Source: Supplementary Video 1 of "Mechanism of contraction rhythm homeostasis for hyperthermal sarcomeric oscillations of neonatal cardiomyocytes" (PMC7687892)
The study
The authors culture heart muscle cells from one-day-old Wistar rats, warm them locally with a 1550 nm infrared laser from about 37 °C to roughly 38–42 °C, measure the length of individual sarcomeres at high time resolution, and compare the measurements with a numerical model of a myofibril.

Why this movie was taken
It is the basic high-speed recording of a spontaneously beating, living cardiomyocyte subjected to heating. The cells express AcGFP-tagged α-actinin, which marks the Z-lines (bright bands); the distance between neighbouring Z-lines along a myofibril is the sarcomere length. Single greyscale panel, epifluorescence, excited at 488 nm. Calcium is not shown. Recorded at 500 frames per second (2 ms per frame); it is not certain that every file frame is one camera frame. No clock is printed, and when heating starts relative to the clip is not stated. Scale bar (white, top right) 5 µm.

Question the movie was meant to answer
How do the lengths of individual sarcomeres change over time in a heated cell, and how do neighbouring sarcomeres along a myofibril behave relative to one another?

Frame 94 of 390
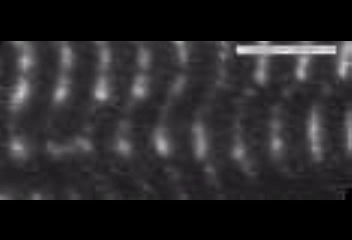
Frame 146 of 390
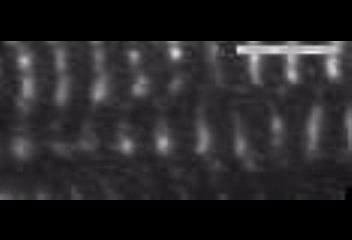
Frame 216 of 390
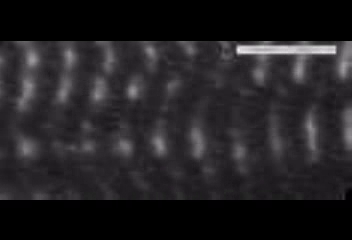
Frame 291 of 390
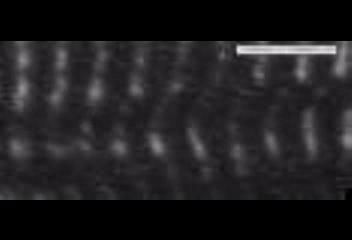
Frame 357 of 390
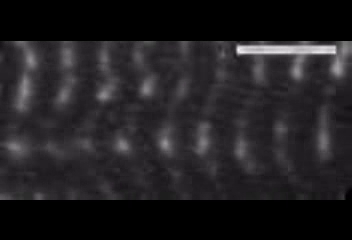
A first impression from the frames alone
Ordinary beats end in a brief burst of sarcomere exchange that resembles the warmed oscillation. Seen: the first two beats (27-31, 57-61) and the last (382-387) end with neighbours yielding in turn, single sarcomeres reaching about 2.1-2.3 µm before even rest near 2.0 µm. The uneven lengths of frames 1-3 fall one 30-frame beat period before the burst at 27-31, so they are probably the tail of an earlier burst. Established: sequential yielding of sarcomeres during relaxation is known in isolated myofibrils. Inference: every relaxation may pass briefly through the partly activated state in which sarcomeres oscillate, and warming would hold the cell there rather than create a new behaviour.

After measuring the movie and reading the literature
Normal beats end with a brief sarcomere oscillation
In three ordinary beats of one cell, most of the tracked contractile units lengthened, shortened and lengthened again, out of step, as the beat ended, rather like the continuous oscillation of the warmed cell; the source paper already plots and explains this.

What this movie cannot test comes first: calcium is not shown, its decay was not changed, and there is no cell that was never lasered. The cause of the burst is therefore inferred. What can be counted is one cell, three complete beats outside the fast-oscillation period, and seven sarcomeres.

Between beats the sarcomeres rest evenly near 2.0 µm. As each of the three beats ends they fall out of step: the spread between neighbours rises from 0.03-0.06 µm at rest to 0.14-0.19 µm, in both fibrils. In 17 of 21 sarcomere-beats there are two separate lengthenings with a re-shortening between them; the same detector found two peaks in none of 28 (shorter) rest windows. So the first reader's observation is real and slightly understated: the burst starts a few frames earlier and lasts about two cycles. Clear overshoot beyond rest is less general, 13 of 21. Neighbours yield in the order three, two, one in one of three beats only.

The resemblance to the warmed oscillation is partial. Intervals in the burst average 5.5 file frames, against 4.7 in the warmed period (4.2 without long gaps), so the burst is slower. The sarcomeres are not independent, so the p values overstate certainty. The direction agrees with the paper's 5.1 Hz minor peak before heating against 7.6 Hz after, and a cooler, slower crossbridge cycle would explain it, but that was not tested here.

The proposed meaning is the source paper's own. Its Discussion calls it surprising that partial oscillations appear at about 37 °C before heating, says the model gives them while calcium falls but not when it is low, and argues that heating lets them persist at low calcium. Supplementary Fig. 1 shows the same field at 500 fps, with hump, trough and overshoot in both plotted beats; Fig. 1a shows two such beats before the laser arrow. The remaining figures and Supplementary Figs 2-5 were opened; the other measured figures treat the heated state or rest noise.

Rivals remain. Two successive yields cannot be excluded with two cycles, and end-of-contraction popping in human stem-cell cardiomyocytes is a near description. The only thing the paper does not plot, neighbour order in the 37 °C burst, varies here and is sampled too coarsely; a later seven-cell reanalysis already treats pre-warming neighbour phase.

Verdict: a real event, with an interpretation that is plausible, partly supported here, and already published in the source paper. Claims about every relaxation go beyond three beats of one cell.

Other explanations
1. One non-repeating sequential yield, as in isolated myofibrils (about 13%). For: 4 of 21 sarcomere-beats have one peak; beat 1 has a neighbour-to-neighbour overshoot. Against: two peaks in 17 of 21 and at 500 fps. It may still describe the last overshoot alone.
2. Stochastic popping and tug-of-war, unrelated to the warmed oscillation (about 10%). For: order changes between beats and the interval differs from the warmed one; end-of-contraction popping and about 3 Hz single-sarcomere oscillation are reported in human iPSC cardiomyocytes. Against: intervals are alike in the three beats (means 5.6, 5.3, 5.5 frames). The two views overlap mechanistically.
3. Frame-rate, compression, focus or tracking artefact (<1%). Against: noise 12-35 nm, overshoots up to 289 nm, both fibrils, independent 500 fps trace. Sampling at about 33 ms does limit peak heights and exact order.
4. Residual heat or laser after-effect (about 1% for beats 1-2, which precede heating if the clip aligns with Fig. 1a; possible for the last beat, as laser-off is not marked).

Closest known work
Nearest: PMC7687892 (source, opened), same cell, event and explanation. Left over: neighbour order in the 37 °C burst.
PMC13542557 (opened, passages): reanalysis of five neighbours in seven cells; before warming fast oscillations 'appear intermittently', valid phase fraction 0.298 against 0.956, anti-phase-rich 0.254 against 0.509. It already covers pre-warming neighbour phase; not aligned to beat end in the passages read.
PMC8996058 (opened): says these oscillations occur at 37-43 °C in cells with calcium cycling at about 1 Hz and may aid early diastolic lengthening; opinion, no new traces.
PMC13574337 (opened, passages): human iPSC cardiomyocytes, popping mostly at the end of contraction, about 3 Hz oscillation; the passages read concern substrate stiffness, not heating.
PMC7932984 (not opened; search abstract only): myofibril relaxation is biphasic, with sarcomeres isometric in the slow phase.

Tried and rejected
My earlier idea that the first hump is synchronous and the second lengthening spreads is withdrawn: in beat 1 humps span frames 21-26 and later peaks 27-31, about equal. A fixed propagation direction is rejected (1 of 3 beats). A period equal to the warmed one is rejected. A Viterbi tracker hopped between lines; its numbers are discarded. The nearest-peak tracker lost frames such as 58 and 384-387; the joint tracker did not. The beat ending near frames 355-357 (up to 2.38 µm) was left out of the count because it falls in the transition out of the fast oscillation.

